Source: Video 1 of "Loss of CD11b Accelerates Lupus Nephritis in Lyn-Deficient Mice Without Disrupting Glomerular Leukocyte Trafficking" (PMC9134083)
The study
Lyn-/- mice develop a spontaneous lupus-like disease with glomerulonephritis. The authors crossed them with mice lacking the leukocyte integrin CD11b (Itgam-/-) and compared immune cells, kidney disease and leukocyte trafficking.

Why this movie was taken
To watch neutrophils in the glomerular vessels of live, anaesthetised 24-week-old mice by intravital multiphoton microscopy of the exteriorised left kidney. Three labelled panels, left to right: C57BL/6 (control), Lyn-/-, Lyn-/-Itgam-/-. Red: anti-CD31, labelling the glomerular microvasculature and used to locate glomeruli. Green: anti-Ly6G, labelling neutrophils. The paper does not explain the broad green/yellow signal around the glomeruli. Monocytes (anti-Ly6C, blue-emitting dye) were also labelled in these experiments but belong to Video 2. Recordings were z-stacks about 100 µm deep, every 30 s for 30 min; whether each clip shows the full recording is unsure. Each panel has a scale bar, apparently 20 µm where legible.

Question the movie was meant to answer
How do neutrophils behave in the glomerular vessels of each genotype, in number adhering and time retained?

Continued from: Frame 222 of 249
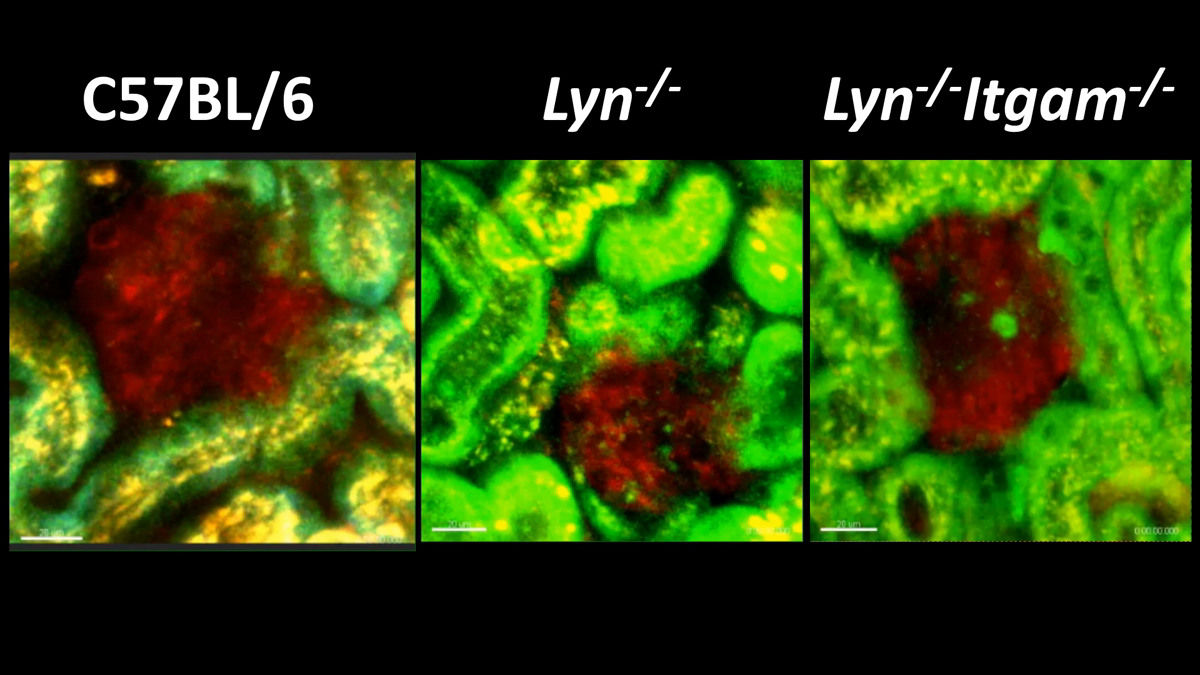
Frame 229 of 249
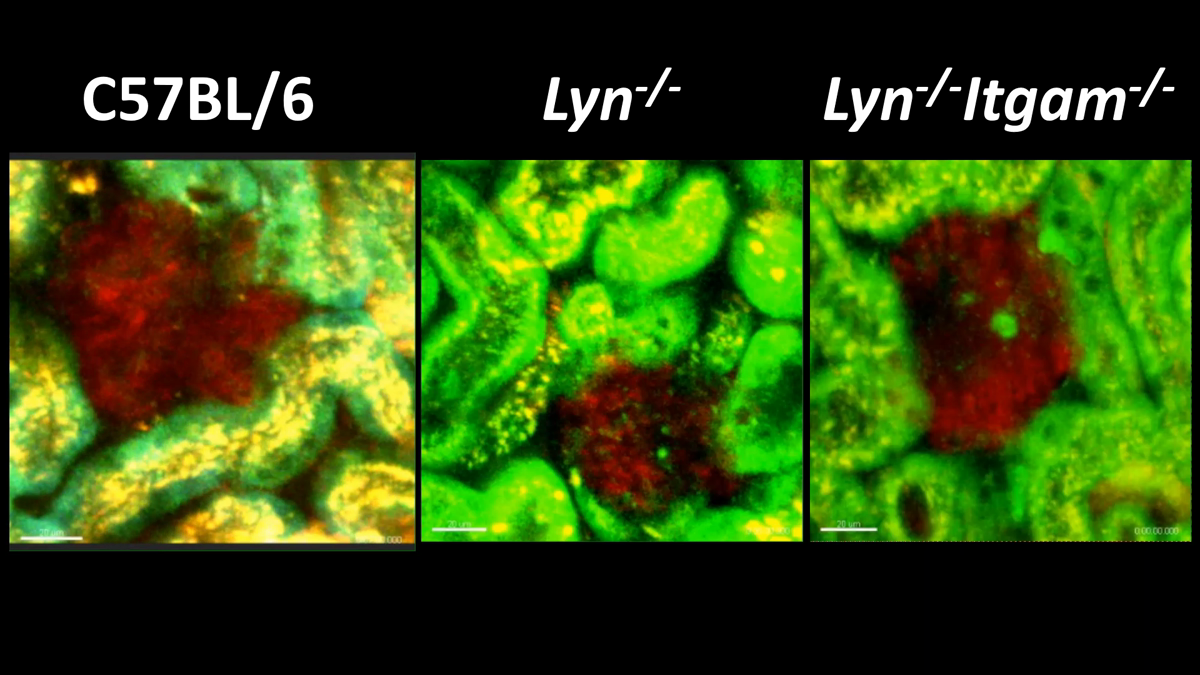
The neutrophil beside the Lyn-/- tuft is still there about 17 minutes into the recording. A wedge-shaped, intensely Ly6G-bright body about 7 µm wide lies between the tuft's upper edge and a tubule, in an image whose clock is partly hidden but whose dimness and plane match the 16:30 image. It sits within about 2 µm of the cell's place then. In clock order the cell can be followed through seven time points from about 14:00, moving some 12 µm in three minutes and ending at this spot, slower than before. It stays outside the CD31-positive tuft, in a peritubular vessel, an arteriole or the tissue beside them.

The next Lyn-/- image is a bright early one, with the two small Ly6G bodies at nearly their usual sites. Their absence from the late image is a difference of time and depth, not detachment. The body near the lower margin is much fainter.

The control tuft changes outline over two recorded steps without revealing a distinct neutrophil. Lyn-/-Itgam-/- remains at 0:00.

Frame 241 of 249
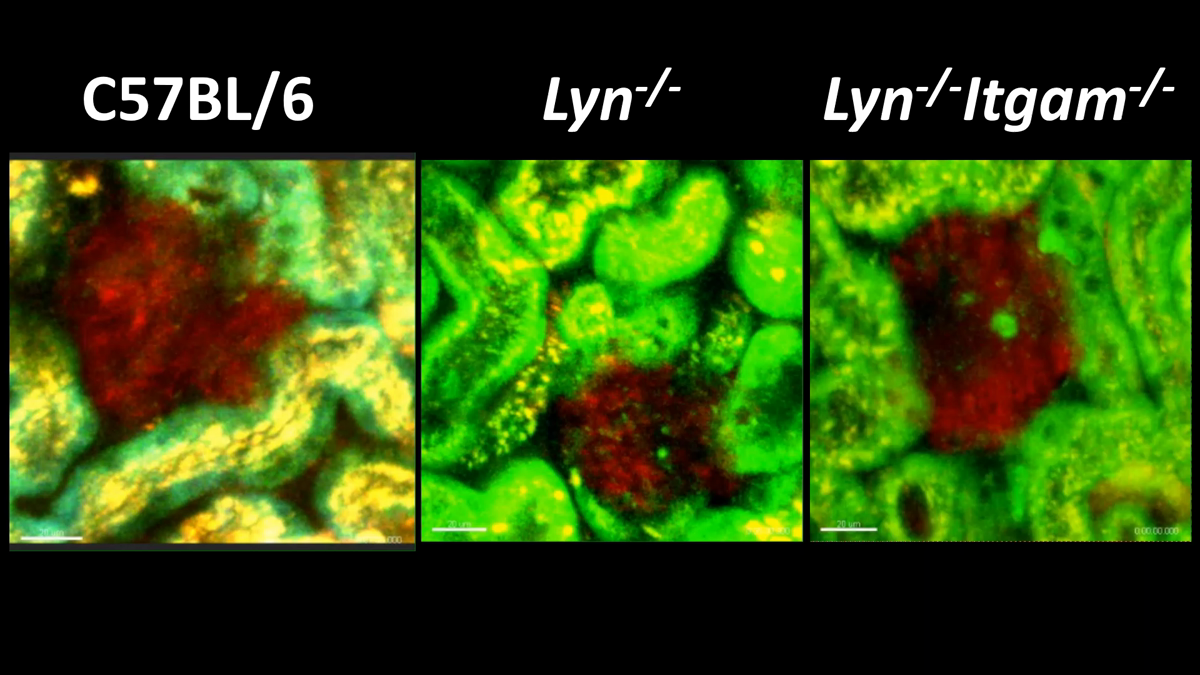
The control glomerulus stays free of any distinct neutrophil through one more recorded step. Its capillary loops and the tubule beneath them change texture together, and the ring-like CD31 profile at the tuft edge is lost as the plane shifts. This is a different slice through the same capillaries, not a vessel closing or a cell passing. An empty slice fits the brief visits suggested earlier, but a neutrophil could still sit at another depth.

The Lyn-/- tuft does not visibly change. Its small Ly6G-bright bodies keep their exact places, but so does every tubular granule, and the hold outlasts the usual recorded step. The panel has run out of images and is holding an early one, so these bodies gain no residence time here, like the central Lyn-/-Itgam-/- cell at 0:00. The evidence on retention therefore rests on the earlier moving stretches, read by their clocks; one tuft per genotype cannot show whether loss of CD11b shortens it.

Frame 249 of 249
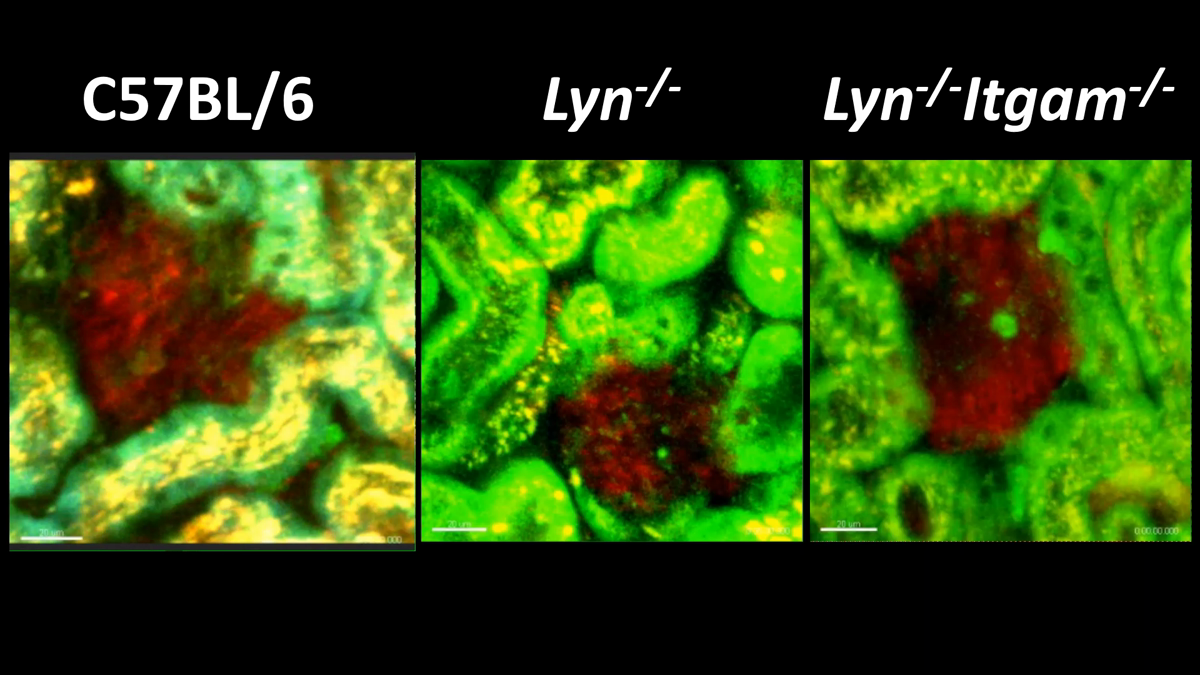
A neutrophil may be occupying the control tuft as the clip ends. A dim body about 10 by 14 µm becomes visible among the lower capillary loops at the last recorded step, close to the site of the dim oval body seen before the bright control cell. The tubules change plane in the same step, so a cell already lodged at another depth, or weak out-of-focus signal, is just as likely as entry. One step earlier, the tuft broadened and its ring-like CD31 profile returned, confirming that the capillary had only left the slice.

Outside the tuft, a compact, brighter Ly6G-channel body about 6 µm wide appears in the CD31-positive gap between tubules. It is probably a neutrophil in a peritubular capillary, which would not count toward glomerular retention. The tissue now looks almost as it did in the opening image, as expected if this panel plays backwards and has looped nearly all the way round.

Both mutant tufts remain on their held images. Overall, the movie shows neutrophils held for about two minutes in the control, at least two at the Lyn-/- tuft edge, and perhaps seven and a half without CD11b. Each interval is cut by the recording or by focus, so this is not a fair comparison of dwell times.

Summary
Glomerular capillaries filter plasma and also hold neutrophils, which pause, deform and crawl there before they leave. The panels do not share one time axis. The Lyn-/-Itgam-/- clock falls from 10:00 to 0:00, so that panel plays backwards and freezes after about frame 150. The control probably also plays backwards and restarts at frame 91. The Lyn-/- images are out of order: its clock reads 10:30 (frame 55), 10:00 (67), 16:00 (127), 12:30 (139) and 15:00 (187). CD31 fades as the clocks advance, which supports this reading.

Put in recorded order, one control neutrophil sits in a capillary for five time points, at least two minutes, and is then gone (frames 85 back to 61). Other control candidates are dim or brief. In Lyn-/-, an elongated cell advances some 12 µm along the tuft edge, is held there at 10:00 and 10:30, and is gone by 11:00 (frames 73, 199, 50, 115, 67, 55, 121). Another crawls outside the tuft from about 14:00 to 17:00 (frames 152, 163, 187, 133, 127, 193, 223). In Lyn-/-Itgam-/-, a central cell is lodged at 0:00 and can be followed, perhaps as one cell, until 7:30, gone by 8:00. A second cell approaches it between 1:30 and 2:30, and marginal cells persist.

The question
The movie answers this partly. Neutrophils occupy or border the tuft in all three genotypes. The control shows one distinct cell, plus one dim one (frames 61–73). Lyn-/- shows one at the tuft edge besides uncertain small bodies, and Lyn-/-Itgam-/- shows several at once (frames 55, 67). Dwell is at least two minutes in the control, about two and a half at the Lyn-/- edge if fading gives the right order, and from two and a half to seven and a half in the double mutant, depending on whether its central cell is one cell. CD11b is therefore not required for retention. This agrees with work in which no adhesion-molecule block removed the constitutive retention of about 3.5 minutes, although Mac-1 mainly mediates the prolonged retention in acute glomerulonephritis (PMC10909409). One tuft per genotype, single planes that shift and unequal recordings cannot show whether losing CD11b lowers adhesion or shortens retention.

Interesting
1. Held and mobile neutrophils share the double-mutant tuft: in true order a second cell closes from about 25 to 17 µm of the held one between 1:30 and 2:30 (frames 127–115). This could be Mac-1-independent crawling, even attraction to an arrested cell, or chance. Moderately sure of the movement, not of the cause. Test by tracking cells in full z-stacks before and after anti-CD11a.

2. In Lyn-/-, one neutrophil crawls about 12 µm in three minutes in the gap just outside the tuft, changing shape throughout (frames 152–223, by clock). It may be in a peritubular vessel or arteriole, or already in the tissue. The track is secure; the compartment is not. Test with a plasma dye and arteriole markers in three dimensions.

3. Small bodies, about 4 µm wide, recur at nearly fixed sites in the early Lyn-/- images (frames 1, 85, 211, 229) and signal mainly in the Ly6G channel. They could be slices of lodged neutrophils, neutrophil fragments or autofluorescent granules. Their persistence is fairly secure; their identity is not. Test with unstained and isotype controls, a neutrophil reporter and a DNA dye.

